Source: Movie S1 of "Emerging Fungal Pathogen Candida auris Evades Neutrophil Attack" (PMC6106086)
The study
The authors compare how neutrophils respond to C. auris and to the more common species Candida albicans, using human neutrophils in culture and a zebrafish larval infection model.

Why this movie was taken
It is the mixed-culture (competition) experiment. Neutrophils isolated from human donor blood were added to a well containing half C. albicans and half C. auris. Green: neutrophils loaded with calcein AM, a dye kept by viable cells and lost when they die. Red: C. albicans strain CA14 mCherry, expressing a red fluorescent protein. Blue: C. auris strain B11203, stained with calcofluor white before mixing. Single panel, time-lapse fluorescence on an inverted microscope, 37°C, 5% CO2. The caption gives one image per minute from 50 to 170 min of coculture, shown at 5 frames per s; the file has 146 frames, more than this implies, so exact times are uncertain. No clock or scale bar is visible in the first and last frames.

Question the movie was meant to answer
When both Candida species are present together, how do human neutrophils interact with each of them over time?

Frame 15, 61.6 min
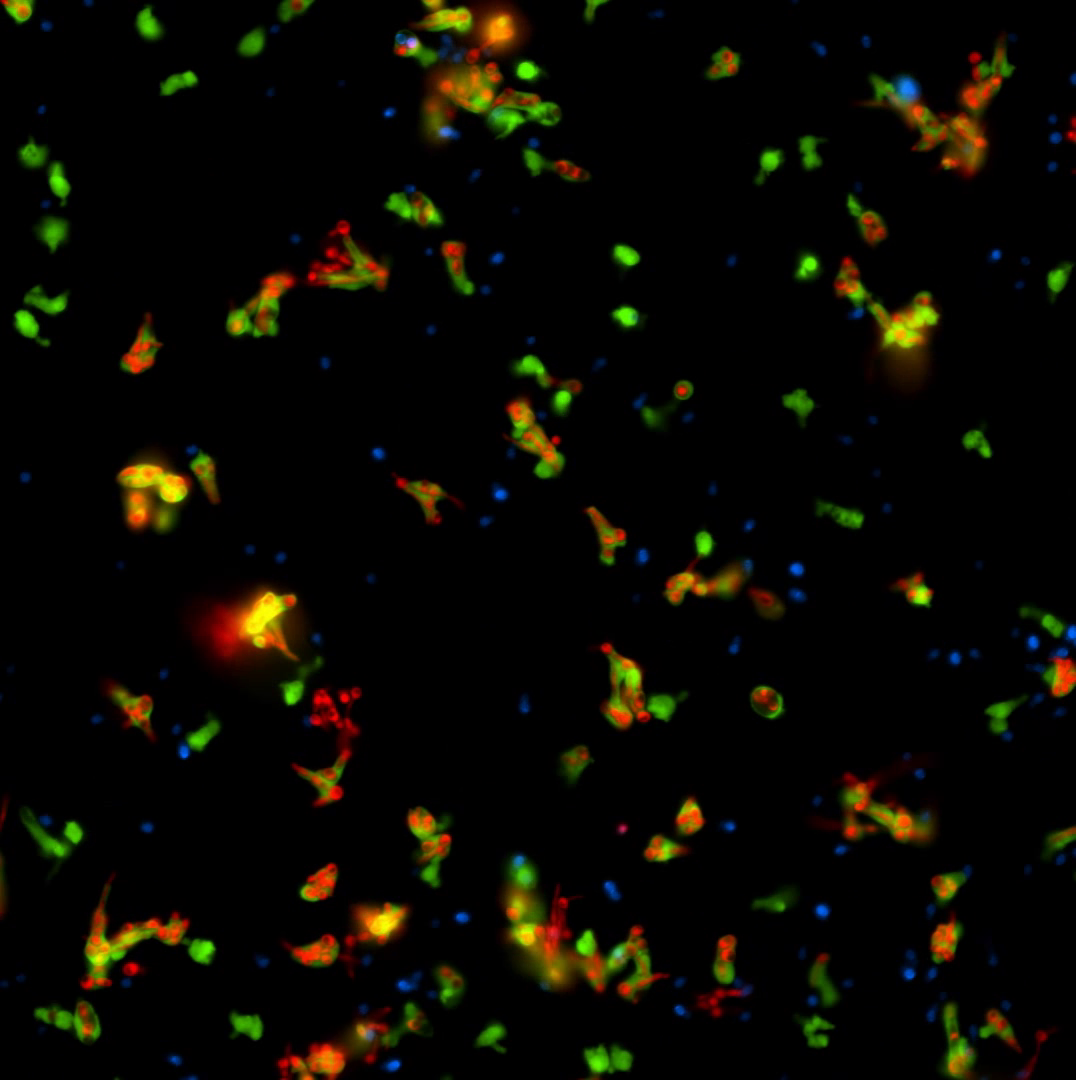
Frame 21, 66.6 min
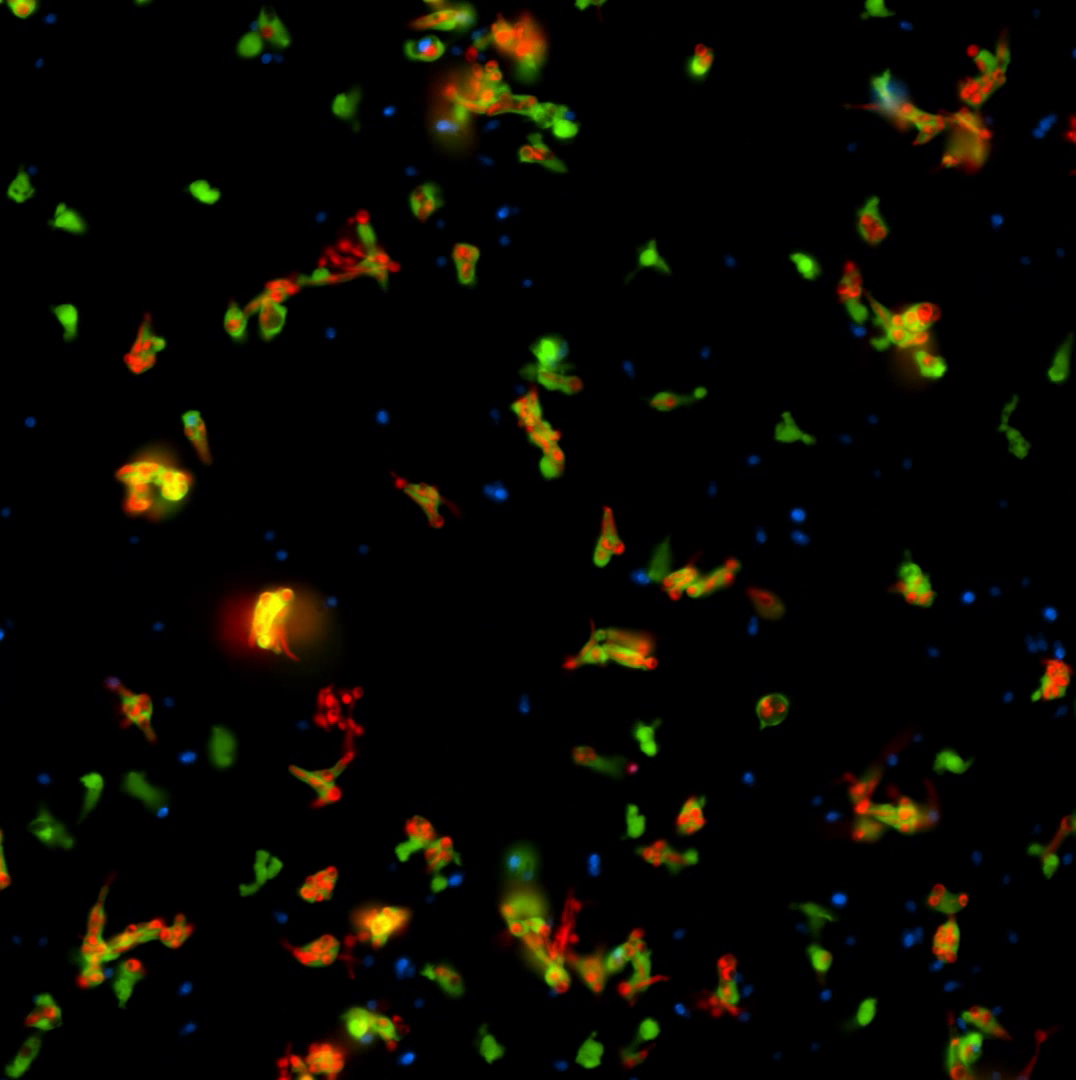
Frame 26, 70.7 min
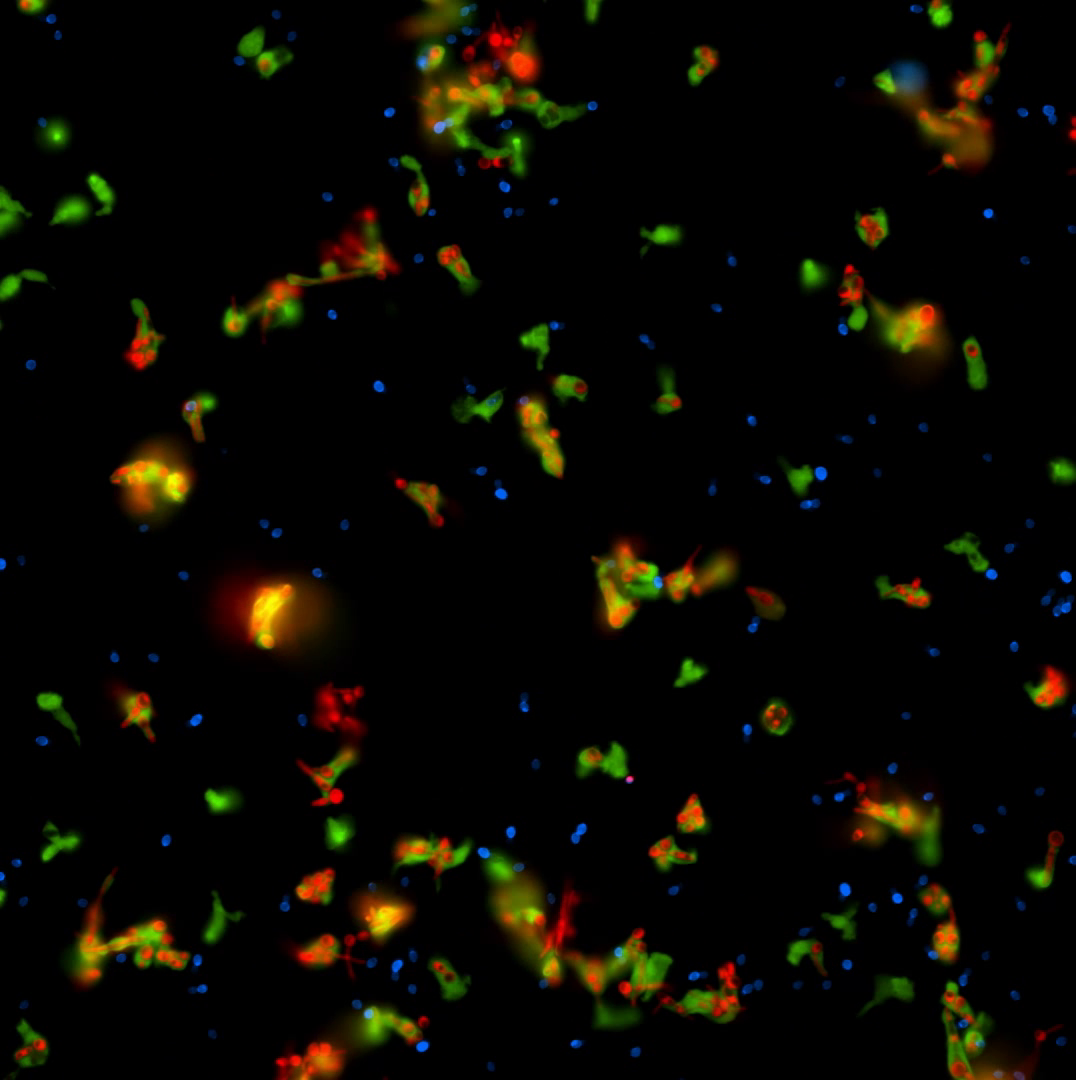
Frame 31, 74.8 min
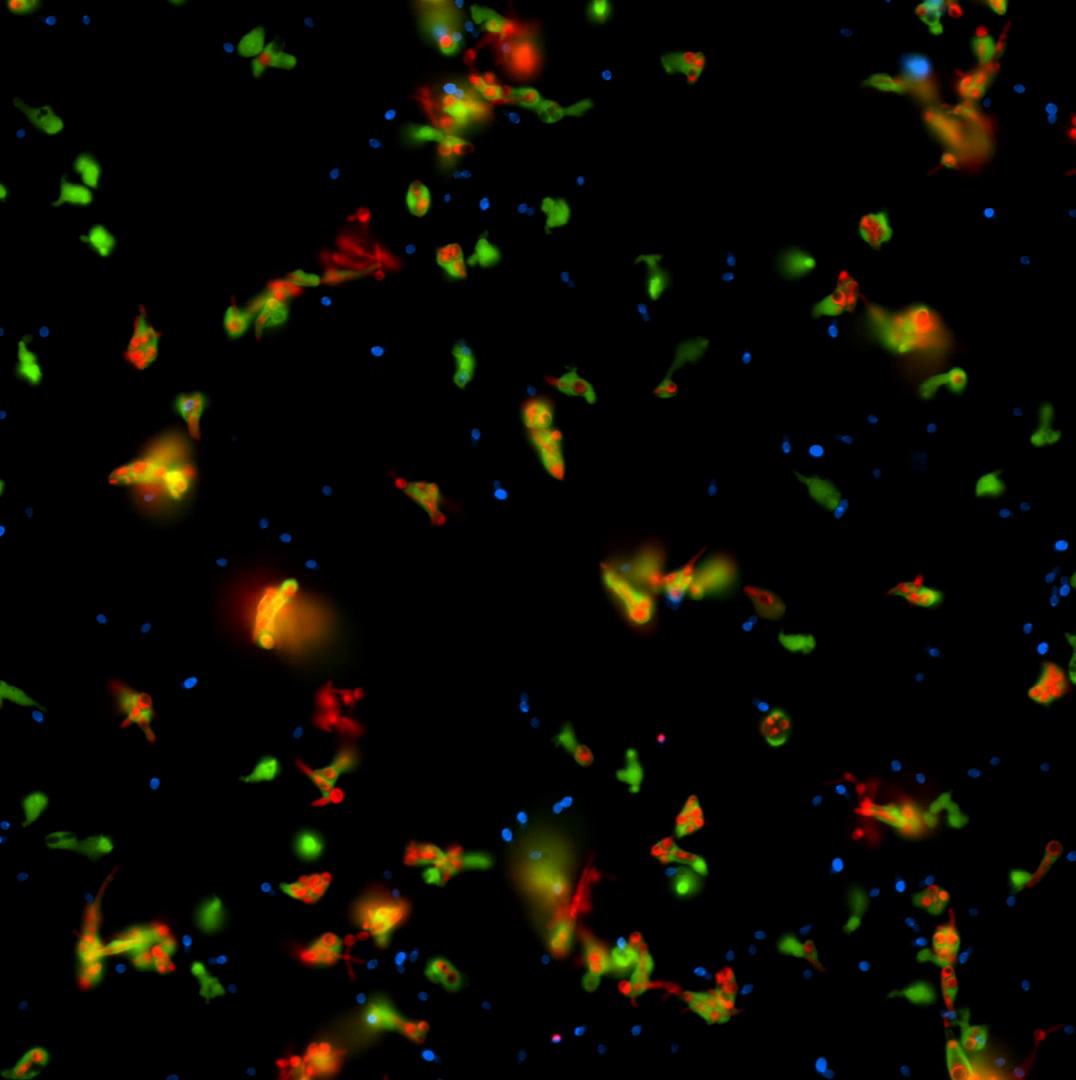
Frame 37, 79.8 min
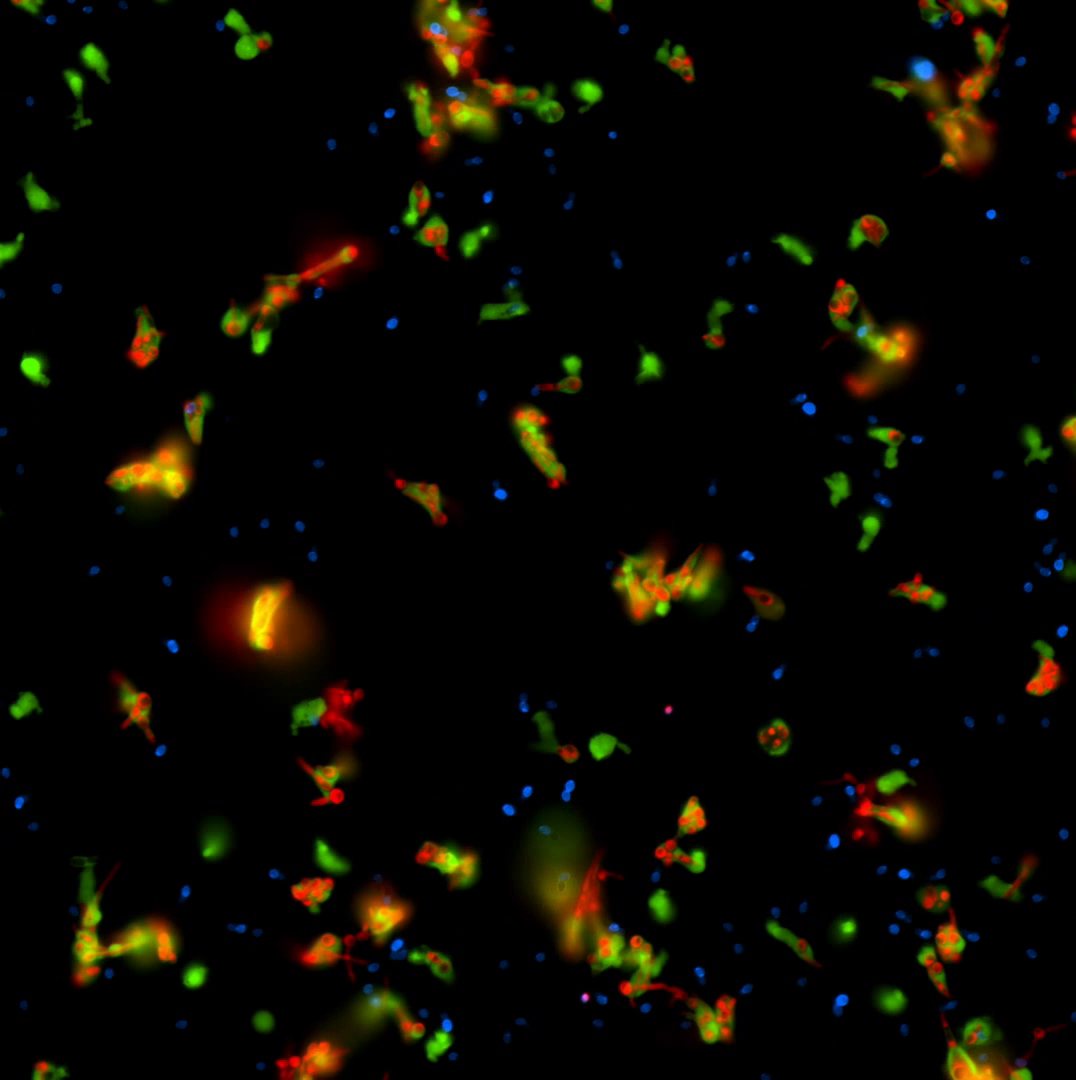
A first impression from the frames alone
C. albicans exposed by neutrophil death is often not retaken, although the same species attracts searchers elsewhere. Seen: the upper part of the group left of mid-field loses its neutrophil at about 61 min and stays largely bare to the end. A live neutrophil sits beside it from about 77 to 85 min and leaves. Bare groups at upper left and the right edge also stay uncovered for about 70 min. Other exposed fungi are retaken (129 and 141 min), so refusal is not absolute. Inference: lysis may change the target, through debris or extracellular DNA coating, degraded opsonins, altered wall, or loss of a living neutrophil's recruiting signal. Geometry could also explain it, since filaments give little to enclose. This would limit clearance separately from species preference.

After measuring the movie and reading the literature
Fungi freed by neutrophil death often stay bare
At 9 of 14 places where a neutrophil on Candida albicans abruptly lost its live-cell dye, the fungi stayed bare to the end of the movie, and since each place got at most about one visit and neutrophils also walked past fungi that had never been covered, the movie gives no sign that the death itself puts off newcomers.

The test that would settle this, commitment per visit matched for shape, density and time with a DNA dye, cannot be run on one movie. What follows is counting on one field.

A neutrophil holding C. albicans can lose its calcein within a frame, leaving bare red fungi. Of 14 legible sites where this happens, 9 stay bare to the end, 4 are retaken and 1 is unresolved. All three sites named by the first reader are real: the mid-left group goes bare at frame 15, and a neutrophil waits beside it in frames 36-46 and leaves; the upper-left and right-edge groups go bare by about frame 60-62. Drift, bleaching and saturation do not explain this.

The proposed cause, that lysis spoils the target, is not supported. Exposed sites receive very few visits: 11 in 773 bare frames, with 14.6 expected by chance placement. At 8 sites, nearby traffic is 0.87 of chance before dye loss and 0.88 after. The null ranges are wide, so a twofold change could be missed. Free neutrophils drop from 57 to 31 per frame. The first reader named few visits as a refuting condition; the count fits it.

Leaving is not special to exposed fungi. Clear decisions at exposed sites are 4 taken and 4 left; at three never-covered targets they are 3 taken and 5 left. Occupied clumps are also touched and left. Compact clusters stay bare while filamentous sites are retaken, against the geometry idea, though two of those clusters had no visitor.

Measurements against my reading: counted by target, 3 of 5 never-covered fungi were taken but only 4 of 13 exposed ones, partly confounded by more neutrophils early. Contact time was 44 frames against 91 expected, a measure biased low. Dropping two sites after the fact gives fewer neighbours than chance, P 0.054. A moderate refusal therefore remains possible, as does a dye-negative corpse still covering the fungi.

The paper, with every figure and supplement viewed, reports dye loss and NETs and shows bare hyphae at 4 h, but never follows recapture. The nearest paper opened shows neutrophil vesicles reducing uptake of C. albicans. What is left as new is a descriptive count without a cause. Survival of C. albicans was about 5% in mixed culture, so bare need not mean escaped.

Seen: bare fungi, few visits, passing. Untested: mechanism.

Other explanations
1. Lysis makes the target less acceptable (about 15%). For: four clear leave events; 4 of 13 exposed versus 3 of 5 never-covered targets taken; contact frames 44 vs 91. Against: four clear recaptures; 4 of 8 vs 3 of 8 decisions; touch-and-leave also at never-covered and occupied targets. Serum was heat-inactivated at 2%, so degraded complement opsonin is unlikely (inference).
2. Active avoidance of the area (about 7%). Dropping sites E1 and E22 gives 20 counts vs 59 expected, P 0.054, but the exclusion is post hoc; all 8 sites give 61 vs 82 (resampled null), P 0.33.
3. Loss of a recruiting signal from a living host (about 6%). Against: arrivals before loss were not above chance. Low power.
4. Filament geometry (about 5%). Against: compact E8, E9 and E20 stay bare while filamentous E12, E14 and E15 are retaken; E8 and E20 had no visits, so shape was not really tested there.
5. A dye-negative corpse or unlabelled cell still covers the fungi (about 7%); no brightfield, cannot be excluded.

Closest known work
Nearest opened: PMC13525865 (passages). Neutrophil vesicles coat C. albicans and reduce neutrophil phagocytosis; a host-derived shield, as the first reader proposed. Differs: opsonised fungi, vesicles attributed to active shedding, no exposure by lysis; a NET contribution is not excluded.
PMC6106086 (source, opened): same movie; dye loss and preference, no recapture.
PMC7184738 (opened, passages): swarming on C. albicans clusters; recruitment plateaus, small clusters give transient swarms, fungi later escape. Larger targets, no per-visit scoring.
PMC12256248 (opened, passages): hyphae are potent swarm triggers there, unlike chance-level arrivals here.
PMC3809565 (opened, passages): video of uptake by neutrophils and macrophages; no lysis-exposed class in the passages read.
PMC5021349 (opened, passages): calcein-labelled neutrophils on biofilm, viable, no NETs.
PMC3528649 (opened, passages): stress responses of engulfed and free cells.
PMC6746390 (search abstract only): conidia passed between phagocytes.
Left as new: only the descriptive count that 9 of 14 sites stay bare, with no demonstrated cause.

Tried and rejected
Rejected causes of bareness: drift, bleaching, saturation, splices. Contact-frame deficit 44 vs 91: set aside as biased by overlap masking, still reported as against my reading. Exclusion of E1 and E22 (P 0.054): post hoc. Positive check of the ring measure in five windows with visits seen by eye: 3-12 counts vs 1.2-3.3 expected, P 0.09-0.33 each, so it registers visits but has weak power. Extra never-covered candidates in a check: most proved to be already held by green cells and were dropped, leaving five. Automatic E6 recapture: not trusted. Fixed-window coverage at 350,699 is zero in sampled frames up to about frame 105 and never above 0.4, but undefined later (too little red in the window); the later state is by eye only.

